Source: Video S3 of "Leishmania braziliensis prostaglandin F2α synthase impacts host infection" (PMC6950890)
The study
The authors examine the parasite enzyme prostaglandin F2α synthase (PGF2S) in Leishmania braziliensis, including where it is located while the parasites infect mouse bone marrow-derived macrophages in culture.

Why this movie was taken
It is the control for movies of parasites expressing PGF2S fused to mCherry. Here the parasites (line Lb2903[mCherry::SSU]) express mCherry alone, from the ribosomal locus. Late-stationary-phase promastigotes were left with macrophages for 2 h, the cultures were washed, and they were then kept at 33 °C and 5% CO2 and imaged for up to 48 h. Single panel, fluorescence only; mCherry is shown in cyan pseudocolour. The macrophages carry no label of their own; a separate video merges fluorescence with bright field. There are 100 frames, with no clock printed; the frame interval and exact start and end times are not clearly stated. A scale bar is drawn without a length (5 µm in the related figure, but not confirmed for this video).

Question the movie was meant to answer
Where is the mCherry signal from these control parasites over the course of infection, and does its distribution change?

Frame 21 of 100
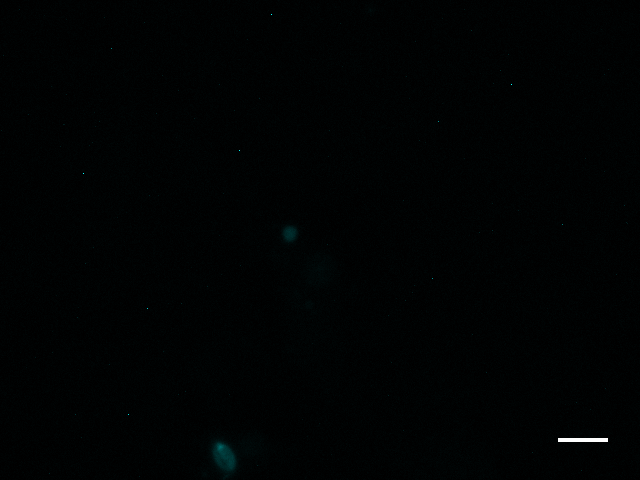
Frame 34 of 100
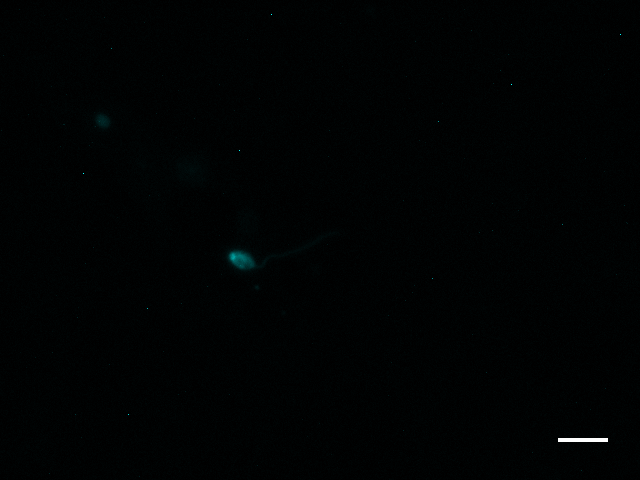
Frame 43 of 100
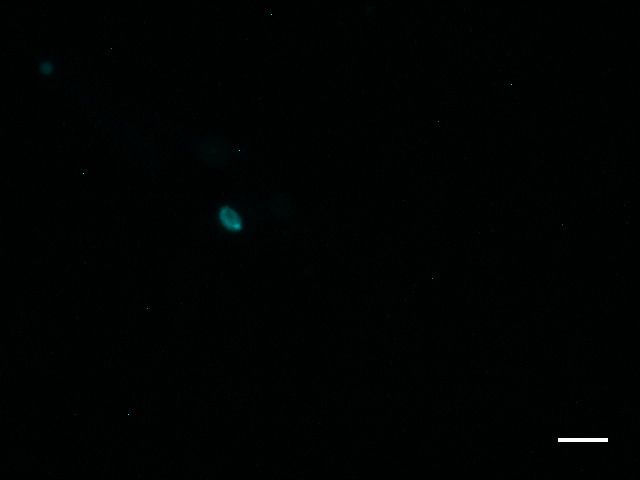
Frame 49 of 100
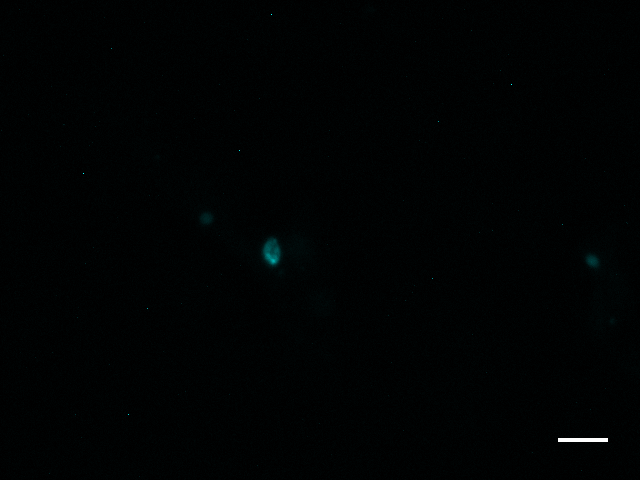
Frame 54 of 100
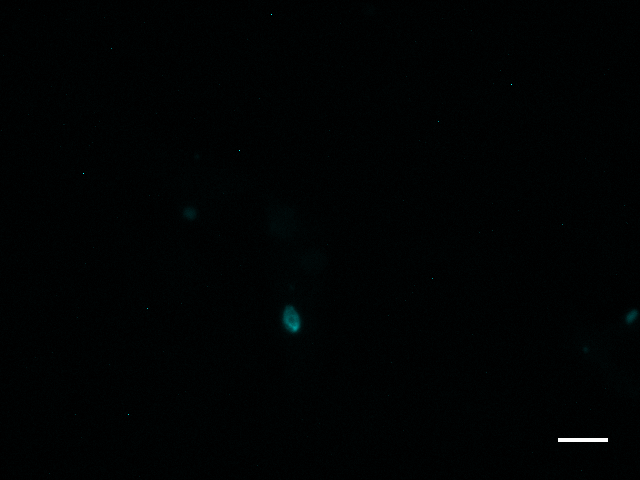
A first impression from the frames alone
A long flagellum inside the macrophage disappears abruptly without first shortening. Seen: the flagellum is two to three times body length from frame 26 to 40 and absent at 43 (per the notes, lost between 42 and 43), while the body stays sharp. It does not reappear through many later orientations. Known: flagellar shortening during amastigote differentiation is usually described as gradual. Inference: shedding or breakage, or wrapping tightly around the body. No detached flagellum is seen, so shedding is not demonstrated. The notes report no drop in body mCherry, so any break probably resealed without bulk leakage.

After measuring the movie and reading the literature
Parasite's long tail vanishes between two frames
Inside a macrophage, one Leishmania parasite kept a long flagellum for about five hours and then lost it from view within one frame interval (about 18 minutes) as its body brightened, so in this single case the flagellum was probably drawn into or folded against the body and not cast off.

Nothing in this movie can tell a flagellum pulled into the cell from one wrapped around it, and the event is single: 1 parasite here, 0 of 3 parasites followed in two other movies. Within those limits the first reader's observation holds.

Leishmania enters macrophages as a promastigote with a long flagellum and becomes an amastigote with almost none. Here one control parasite beside the macrophage nucleus keeps its flagellum through every frame from 24 to 42, about 75 px outside the body at both ends of that period. At frame 43 it is gone and is not found again, though later frames are dim. At 18 min per frame, inferred from Methods and Fig. 4, the loss falls between 12:36 and 12:54.

Shedding or breakage, one of the reader's suggestions, is disfavoured. The body did not lose signal but gained 3,870 counts, against a usual frame-to-frame SD of 649; the traced flagellum had held about 3,000. Background and the second parasite stayed level. The body turned by 60 degrees in that step, but 8 other large turns changed the sum by at most 1,364, and no vacuole overlapped the body in frame 43. Pasted copies of the flagellum are found unless heavily blurred, yet no detached one is seen. So the flagellum or its contents most likely ended in or against the body.

Several results limit this. The gain exceeds the traced flagellum, so strict balance is not shown. It came mainly as a larger body at unchanged brightness and faded by about frame 51. Early in the movie this same parasite had a hidden flagellum that later emerged, so wrapping is a state it can adopt. A heavily defocused flagellum would escape the finder. In Video S1 one parasite shortened over about three frames with no body gain and another folded its flagellum onto its body; in Video S5 one faded out of focus.

The source paper prints this parasite with a flagellum at 12:00 and without at 18:00 (Fig. 5b) without comment in the text read; Figures S1-S3 show no flagella. The nearest study opened, in L. mexicana, describes decelerating shortening over 16 h with widely varying rates, so a fast outlier is possible. What is left as new is one abrupt loss with a body gain. Membrane and axonemal markers imaged in 3D each minute from 10 to 15 h would decide between retraction and wrapping.

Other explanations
1) Wrapping or folding against the body (about 37%, inside the same family). For: this same parasite shows no clear flagellum in frames 1-2, then one emerges over frames 3-8 while the body falls from about 32,400 to 29,800-30,300 and the flagellum rises to about 1,700-1,900. Caveat: a fluorescent vacuole touches the body or underlies the flagellum in several of those frames, so these sums are contaminated; the emergence itself is plain by eye. One parasite in S1 folds its flagellum onto its body, frames 56-62. Against: no unfolding seen after frame 43.

2) Shedding or breakage (about 12%). For: abruptness; a faint spot near the former base in frames 44-46. Against: no detached filament though injected copies are found; the body gained signal. A fragment that dissolved or lost its mCherry at once would escape.

3) Flagellum out of the focal plane (about 13%). For: a copy blurred by sigma 5 px is missed, and the body turned 60 degrees. Against: body edge stays sharp (0.193 to 0.178), absence persists through many orientations, and other large turns gave no body jump.

4) Lamp, splice or display artefact, or overlap by a fluorescent vacuole (about 5%). Against: background and second parasite flat, no repeated frames, vacuoles 39 and 57 px away in frame 43. In frames 44-47 a vacuole comes within 21-32 px, so the later frames are less clean than frame 43.

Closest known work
Nearest: PMC4682162 (opened; Wheeler, Gluenz and Gull 2015, L. mexicana). Same: time-lapse, at 5 min intervals, of promastigotes in bone marrow macrophages; viable cells lose the external flagellum over the first 16 h without division. Different: shortening is decelerating, median rate constant 0.265 per h, with widely varying rates; at the median a flagellum would fall to about a quarter in 5.4 h (my arithmetic), while this one stayed level and then vanished. Left as new: one L. braziliensis parasite with an all-at-once loss and a body gain. Because their rates vary widely and I did not see their individual curves, a fast outlier of the same process is not excluded.

PMC6879719 (opened; Leptomonas pyrrhocoris): rapid but partial, cell-cycle-linked flagellar disassembly at about 0.089 um/min.

PMC12659703 (opened; chytrid fungus): whole cilium retracted, coiled in the body and degraded over about 2 h; same kind of event, different organism.

PMC6699714 (abstract only): mammalian primary cilia lost mostly by whole-cilium shedding, so shedding is a real alternative.

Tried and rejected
Two further flagellum measures failed and are not used: the ridge trace in a check missed the flagellum in frames 34-40 and 42, and the smoothed mask in a check missed most of it in frames 36-42 and returned 841-2,728 counts of halo or vacuole after the loss. Flagellar values therefore rest on a check alone. The first body script crashed and was rerun.

Against the reading: the S1 parasite that shortened over frames 43-46 shows no body step (32,333, 32,997, 31,658, 31,214, 31,142 in frames 42-46), though host signal surrounds it. Body sums in S5 rise over frames 61-63 but vary with focus, so nothing was drawn from them. The early emergence in frames 1-8 was first taken as a clean positive control for signal balance; vacuole overlap weakens it and it is now used only as visual evidence that the flagellum can be hidden. Scale bar not used for microns. A suspected gap at the flagellar base in frame 42 was dropped: continuous in a check.

